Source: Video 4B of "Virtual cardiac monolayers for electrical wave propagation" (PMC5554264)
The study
The authors grow sheets (monolayers) of neonatal rat ventricular cells, a mix of cardiomyocytes and fibroblasts, on fibronectin-coated glass with or without aligned polymer nanofibres. They build a computer model of the tissue and compare electrical excitation in real and simulated sheets.

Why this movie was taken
It appears to be an experimental optical mapping recording, shown as a single greyscale panel. The caption is only the label, so it is unsure whether the sample is isotropic or on nanofibres, or which part is in view; it may be one of the L-shaped samples used to measure velocity along and across the fibres. In the paper's mapping experiments, 3- to 5-day-old sheets were loaded with the dye Fluo-4 (brighter when calcium rises), stimulated with an electrode and filmed at room temperature through a macro-view fluorescence microscope at 68 frames per second (about 15 ms per frame if none were dropped). No clock or scale bar is visible in the first and last frames.

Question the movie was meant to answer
Where and when does the calcium signal change across the sample, and how does any change move, if it does?

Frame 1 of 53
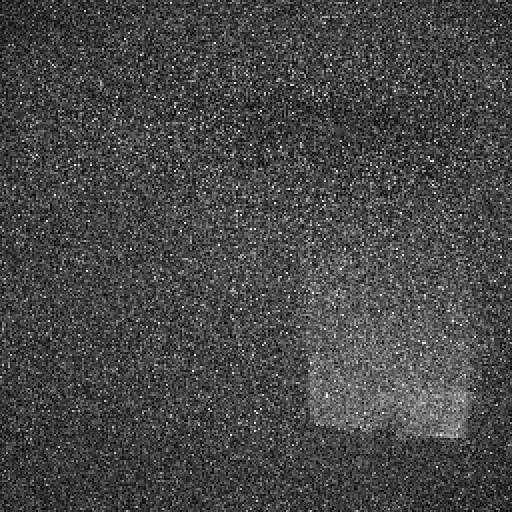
The tissue is a sheet of neonatal rat ventricular cells, in which cardiomyocytes carry the excitation and interspersed fibroblasts can slow or interrupt it. In cardiomyocytes generally, sodium channels fire an action potential, current passes through gap junctions to depolarise the neighbours, and L-type channels admit calcium that triggers further release from the sarcoplasmic reticulum. SERCA and the sodium-calcium exchanger then clear it, far more slowly than it rose. Fluo-4 reports this calcium, so it follows the electrical wave with a short delay. The experiment asks where calcium rises, and how quickly and in which direction that rise travels; if nanofibres align the cells, conduction should be faster along them than across.

Calcium is already unequal across the sheet: Fluo-4 is brightest at one blunt, sharply bounded end of what looks like a strip and fades gradually into the interior, while the rest is hardly above noise. The straight sides probably mark the edge of the cell layer. This could be a new wave leaving a stimulated end, or the tail of an earlier wave whose last-activated cells are still clearing calcium. The gradual fade slightly favours the tail, but uneven dye or cell density could also contribute, and one frame cannot give direction.

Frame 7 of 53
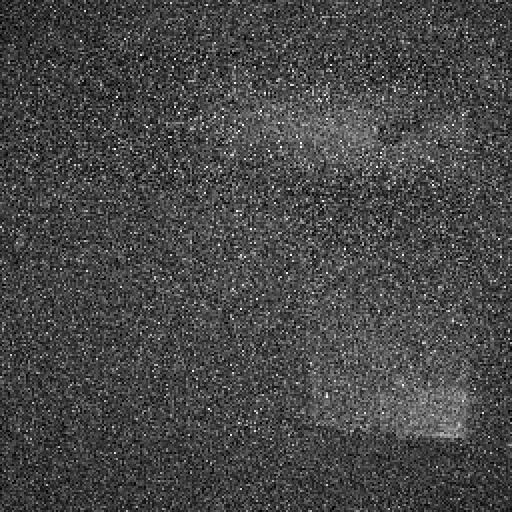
A new calcium wave is starting before the previous one has quite finished. In cells near the opposite end of the lit region, well away from the blunt end, Fluo-4 begins to rise two or three frames in. The rise then strengthens and widens over roughly 50 ms (at 68 frames per second), as expected if L-type entry and sarcoplasmic reticulum release are recruited in successive neighbours. The recording appears averaged over about ten frames, so each cell's true upstroke is probably steeper. Excitation probably began here, at the electrode or a spontaneous focus; neither can be identified.

The active area is longer across the strip than toward the blunt end. That could reflect faster conduction along aligned cells, but sheet shape or an extended source could do the same. A dim bar separates a fainter active patch, perhaps marking poorly excitable cells or a shadow.

Meanwhile the interior of the blunt end dims steadily, its outer corner holds a plateau before starting to fall, and a small notch in the end margin even brightens slightly. The corner and notch therefore activated last in the earlier wave, which strengthens the tail reading: SERCA and the exchanger are probably already lowering calcium in the interior while these last cells are only reaching their peak.

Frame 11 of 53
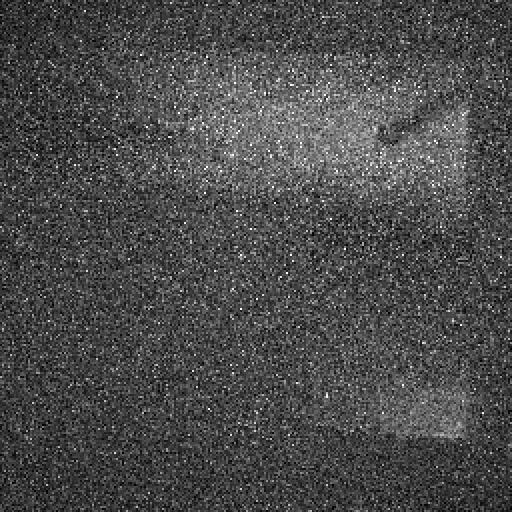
The new wave is spreading as cardiomyocytes recruit resting neighbours through gap junctions, each releasing calcium in turn. Over about 60 ms, Fluo-4 brightens throughout the active area and its front advances both sideways and toward the blunt end, where a dim zone of probably recovered cells lies ahead. Cells first excited remain bright, so the region grows as a filled area: clearance is slow compared with the advance.

The dim notch now stands out as a narrow, round-tipped bar with active cells on both sides and around its tip. It is therefore more likely the stimulating electrode's shadow than a patch of poorly excitable cells, and its place near the origin favours a paced wave.

The front now extends sideways beyond the blunt end's width, so the earlier "across the strip" description may be wrong: this could be the second arm of an L-shaped sheet. Sideways spread looks somewhat faster, but fibre direction remains unknown. The blunt end keeps dimming, as expected for an earlier wave's tail.

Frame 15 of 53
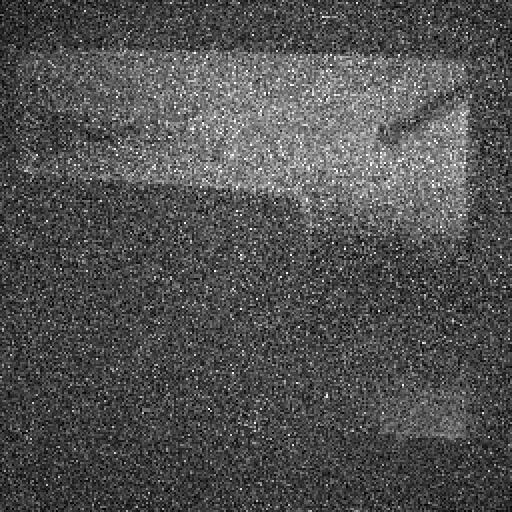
The wave has now run the whole length of one arm of an L-shaped sheet, while in the other it has only just passed the elbow. In about 60 ms, cardiomyocytes out to the far end of the first arm raised their calcium, reaching it by about 45 ms. Over the same time the front toward the blunt end advanced only about a third as far or less. Both arms are fed from the elbow beside the probable electrode, so the difference suggests anisotropic conduction, probably with cells aligned along the fast arm: aligned cells usually pass current with fewer junctional crossings per distance. Local differences in coupling or fibroblast content remain possible.

The sharp inner corner confirms the two-arm reading, so the "strip" was the slow arm. Its blunt end, still dimming, would be the last place a previous wave reached, which fits its lingering calcium. A dim streak inside the fast arm may mark sparse, poorly loaded or late-activating cells.

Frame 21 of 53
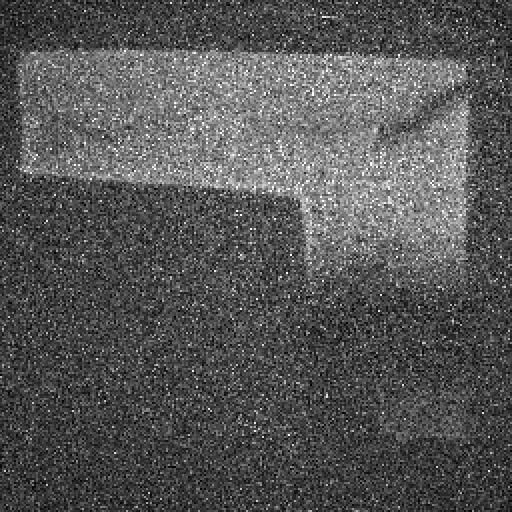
The wave now has only the slow arm left to excite, and it advances there as a steady, nearly transverse front. Over about 90 ms (at 68 frames per second), cardiomyocytes along roughly another fifth of this arm raise their calcium, with no obvious pause or acceleration. Continued slow travel well past the elbow makes a local delay at the turn less likely, and better fits slow coupling along the whole arm, probably conduction across aligned cells. The margins lead the middle slightly, perhaps because cell density or coupling varies across the arm.

In the fast arm, calcium keeps rising at the far end until Fluo-4 is nearly even throughout. The dim streak partly fills in, so its cells are probably late or poorly loaded rather than wholly inexcitable. At the origin, calcium peaks about 0.2 s after it began to rise and has just started to fall, by about a tenth; room temperature probably slows SERCA and the exchanger. In the slow arm, the interior ahead of the front is back near its resting level, but the outer corner of the blunt end still holds about half of its excess from the earlier wave.

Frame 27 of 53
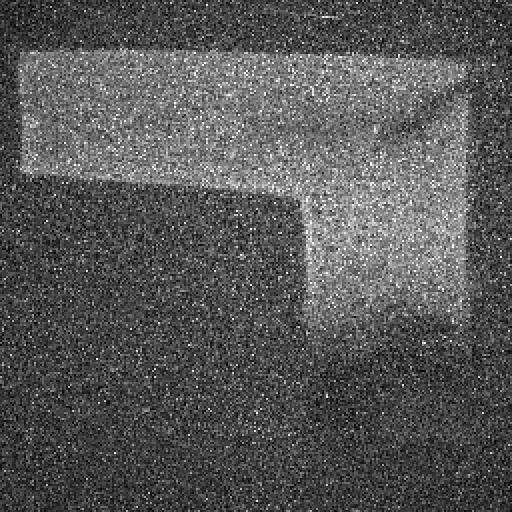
Recovery spreads out from the origin while activation continues down the slow arm, so both ends of one calcium wave are visible. In an elongated area beside the tip of the electrode shadow, Fluo-4 has lost about a third of its rise, roughly 350 ms after these cells first rose, whereas the far end of the fast arm is only now at its peak. Cells activated first are therefore clearing first, probably as SERCA and the exchanger overtake the ended release.

The front recruits about another fifth of the slow arm beyond the elbow in some 90 ms, close to its earlier pace, which continues to favour uniformly slow coupling, probably across aligned cells. It has become less even: cells along the inner margin lead, while a patch nearer the outer side lags, perhaps because fibroblasts or weaker junctions delay excitation there. It still fires as one connected front, with no sign of block.

The inner part of the blunt end has returned to its resting level, so its cells have probably regained excitability. The outer corner still keeps about a third of its excess and is falling slowly, so its recovery may be less complete.

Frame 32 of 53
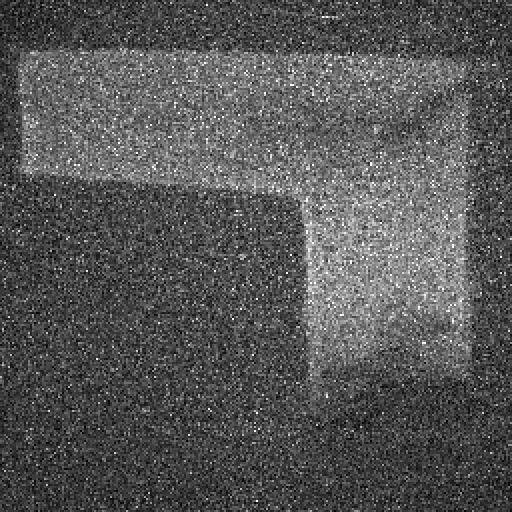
The wave keeps its slow pace while going around the lagging patch. Over about 75 ms, cardiomyocytes along roughly another sixth of the slow arm raise their calcium. Near the outer margin, cells beyond the patch brighten while the patch itself stays dim and fills only partly, so excitation has probably reached them from its sides. The patch's weak rise fits sparse or poorly loaded myocytes, or fibroblast-rich tissue with delayed excitation. Whichever applies, the obstacle is too small to block the wave. The inner margin still leads as a narrow tongue, perhaps because cells are denser or better coupled there.

Behind the front, recovery now extends along the whole fast arm. Its far end has begun to dim too, though less than the origin, while the recently excited slow arm is now brightest. Clearance thus follows the order of activation, as expected if each cell's calcium uptake and extrusion run on a similar timetable after it fires.

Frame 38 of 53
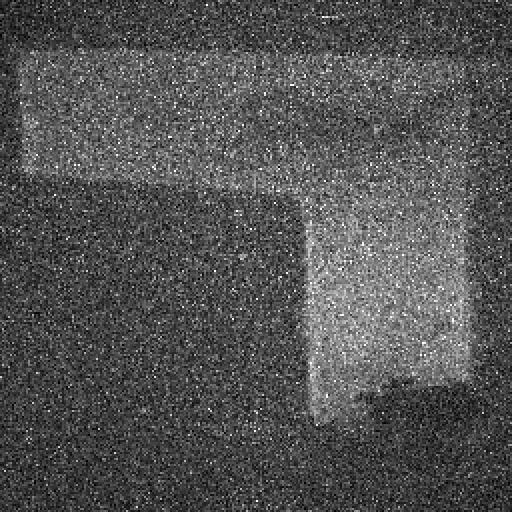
The wave has reached one corner of the blunt end but has halted short of the other. Within about 45 ms, cardiomyocytes along the inner margin carry it to the inner corner, and calcium then spreads slowly sideways into the middle of the end. On the outer side the front stops at a sharp, ragged, stationary boundary. Tissue does lie beyond it, because that outer corner was the brightest part of the sheet in the first frame; it now looks fully dim. Conduction is therefore delayed or blocked there, perhaps by weak coupling, fibroblast-rich tissue or incomplete recovery from the earlier wave. No reflected wave is visible, as expected when the cells behind the front are still refractory.

The lagging patch has filled, though to only about three-quarters of the rise beside it, so its cells were late and perhaps also sparser or less well loaded.

From the origin, calcium took roughly 0.4 s to reach the inner corner of the slow arm but about 0.16 s to reach the end of the fast arm over a similar distance. The mid-arm fronts differ in speed about threefold, which fits anisotropic coupling. Meanwhile the fast arm and elbow keep clearing calcium, and recovery is entering the slow arm.

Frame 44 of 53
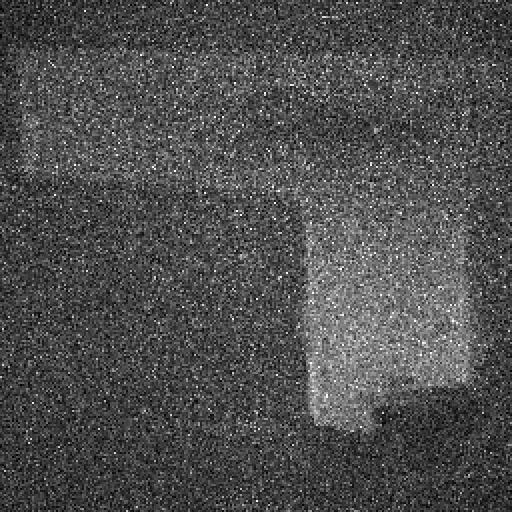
Recovery now dominates, while the last parts of the blunt end begin to activate. Cardiomyocytes beside the inner corner, dim in the middle until now, brighten over about 60 ms and fill that tip. At the very end of the interval, Fluo-4 also starts to rise faintly in a thin band just beyond the ragged boundary, first near the middle of the end, so excitation is probably leaking into the stalled outer corner from that side. Most of the corner is still dark. No reflected or new wave appears.

About 0.6 s after the origin fired, Fluo-4 there is nearly back to where it started, while the elbow keeps about 40% of its rise and the far end of the fast arm about half. The dimming spreads down the slow arm toward its end. This recovery edge is broad where the activation front was sharp, as expected if SERCA and the exchanger lower calcium gradually in each cell, with the start time set by the passing wave.

The fade from the slow arm toward the elbow now resembles that of the first frame, which supports reading that opening signal as the tail of an earlier wave. The outer corner is the exception: it was brightest then and is darkest now.

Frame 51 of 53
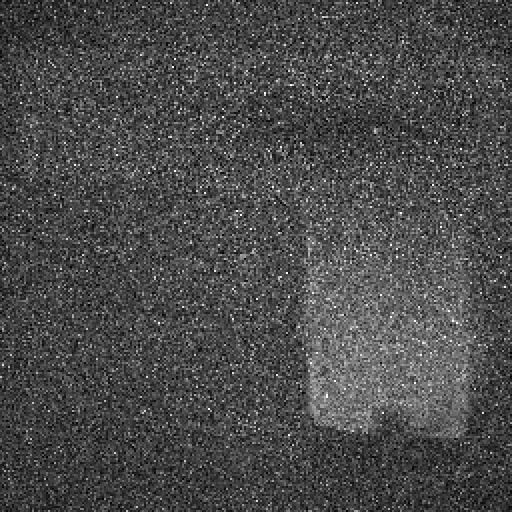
The stalled outer corner of the blunt end now fires. Calcium, which had begun to rise just beyond the ragged boundary, fills the corner over the next 60 to 90 ms. The rise is not simultaneous: cells near the middle of the end lead, and those at the outer margin and the extreme end follow within about 50 ms. Excitation thus probably entered from the already active inner side and went around, rather than straight across the boundary. Cells just beyond the line reach half their rise about 0.2 s after those just before it on the outer side. Poor coupling or fibroblast-rich tissue along that line could have held back the current. Because these cells also fired late in the earlier wave, they had less time to recover, so residual refractoriness may have added to the delay.

A small notch beside the inner tip is still the darkest part, but it starts to brighten faintly in the last few frames, so it is probably very late rather than empty.

Behind this, calcium at the origin is back to its starting level, the elbow and the far end of the fast arm keep a fifth to a third of their rise, and clearance has dimmed the upper half of the slow arm. The blunt end stays brightest because it fired last, closely resembling the opening pattern. The origin shows no new beat.

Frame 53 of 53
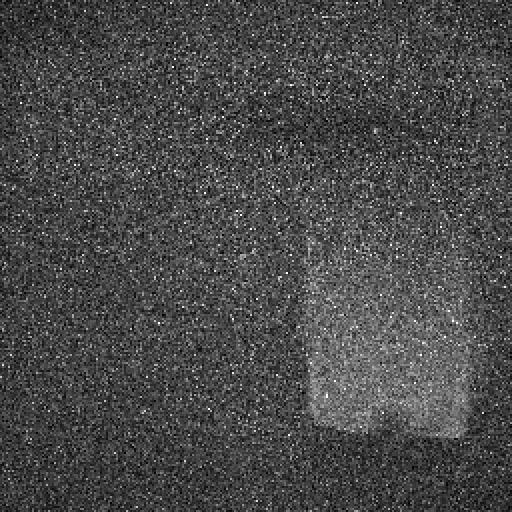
The late-firing corner is still raising its calcium while the rest of the sheet recovers. Over the last 30 ms or so, Fluo-4 rises further in the outer corner of the blunt end, now about as bright as its neighbours, so these cardiomyocytes gave a delayed but substantial transient. The notch beside the inner tip keeps brightening too, though it remains dimmer. Together with its slight brightening in the opening frames, this makes it excitable tissue that fires last in each wave, not a gap. Farther up the slow arm, dimming continues gradually as SERCA and the exchanger probably keep lowering calcium.

The outer corner rose about 0.6 s after the origin, so the 0.4 s for the inner corner excludes it; the steady mid-arm front is the better guide to conduction speed. The fast arm and elbow keep at most a quarter of their rise. The sheet ends a few frames short of its opening state, so waves probably repeat from the same origin roughly every 0.8 s. The next beat would then fall just after the recording, and its absence here says little.

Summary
Cardiomyocytes in this L-shaped sheet pass excitation to one another, presumably through gap junctions, and each then releases calcium that Fluo-4 reports. At the start, the blunt end of one arm is still clearing calcium from an earlier wave, and its last cells are only now peaking. At about 0.03 to 0.04 s (68 frames per second) a new wave begins near the elbow, beside the probable electrode. It reaches the far end of one arm by about 0.2 s, but in the other arm it has barely passed the elbow. There it continues as a slow, fairly steady front, briefly delayed at one patch, and reaches the inner corner of the blunt end at about 0.5 s. The outer corner stalls, begins to rise at about 0.62 s and fires mainly at 0.65 to 0.7 s, apparently entered from the inner side; a small notch follows last. Calcium at the origin peaks near 0.2 s, and recovery then follows the order of activation, probably as SERCA and the exchanger remove calcium. By 0.76 s the sheet closely resembles its starting state, with no new beat yet.

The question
The movie answers this clearly for place, order and direction, and partly for speed. Calcium rises first near the elbow, then along both arms away from it. Frame 15 shows the fast arm active throughout while the slow arm is mostly resting; frame 27 shows the front midway down the slow arm; frames 44 and 53 show its late end. Judged by the mid-arm fronts, the fast arm conducts about three times faster. Without a scale bar, absolute velocity cannot be given, and because the recording appears averaged over about ten frames, rise times within a cell cannot be read either. Alignment along the fast arm is the likely cause, but no fibres are visible. Patterned rat cultures elsewhere gave ratios of about 1.4 to 2.2 (PMC4459200), so a threefold difference would be strong anisotropy. In the companion recording of a round sheet (Video 4A), the early spread is nearly equal in all directions, which fits that contrast. Whether the wave was paced remains uncertain, though a repeat of roughly 0.8 s is suggested by how nearly the last frames match the first.

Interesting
1. The outer corner of the blunt end stays dark until about frame 44 and is bright in frame 53. It was also brightest in frame 1, behind the same sharp line, and the last to clear, so it fired late in the earlier wave too. In the new wave, cells beyond the line lag those before it by about 0.2 s. A fixed line of weak coupling is likely (fairly sure), though incomplete recovery could add to it. Slower pacing with voltage dye, then connexin-43 and vimentin staining, would separate these.

2. A patch in the slow arm lags and rises to only about three-quarters of its neighbours, while the inner margin leads, without block. Fibroblast clusters or uneven cell density could bend the front (low confidence). Mapping the same field, then staining for α-actinin and vimentin, would test this.

3. The new wave starts while the last cells of the blunt end, including the notch, are still at or near their calcium peak, so recovery time before the next beat might become limiting there at faster rates (fairly sure of the overlap, unsure of the consequence). Stepwise faster pacing would show whether alternans or block begins there.

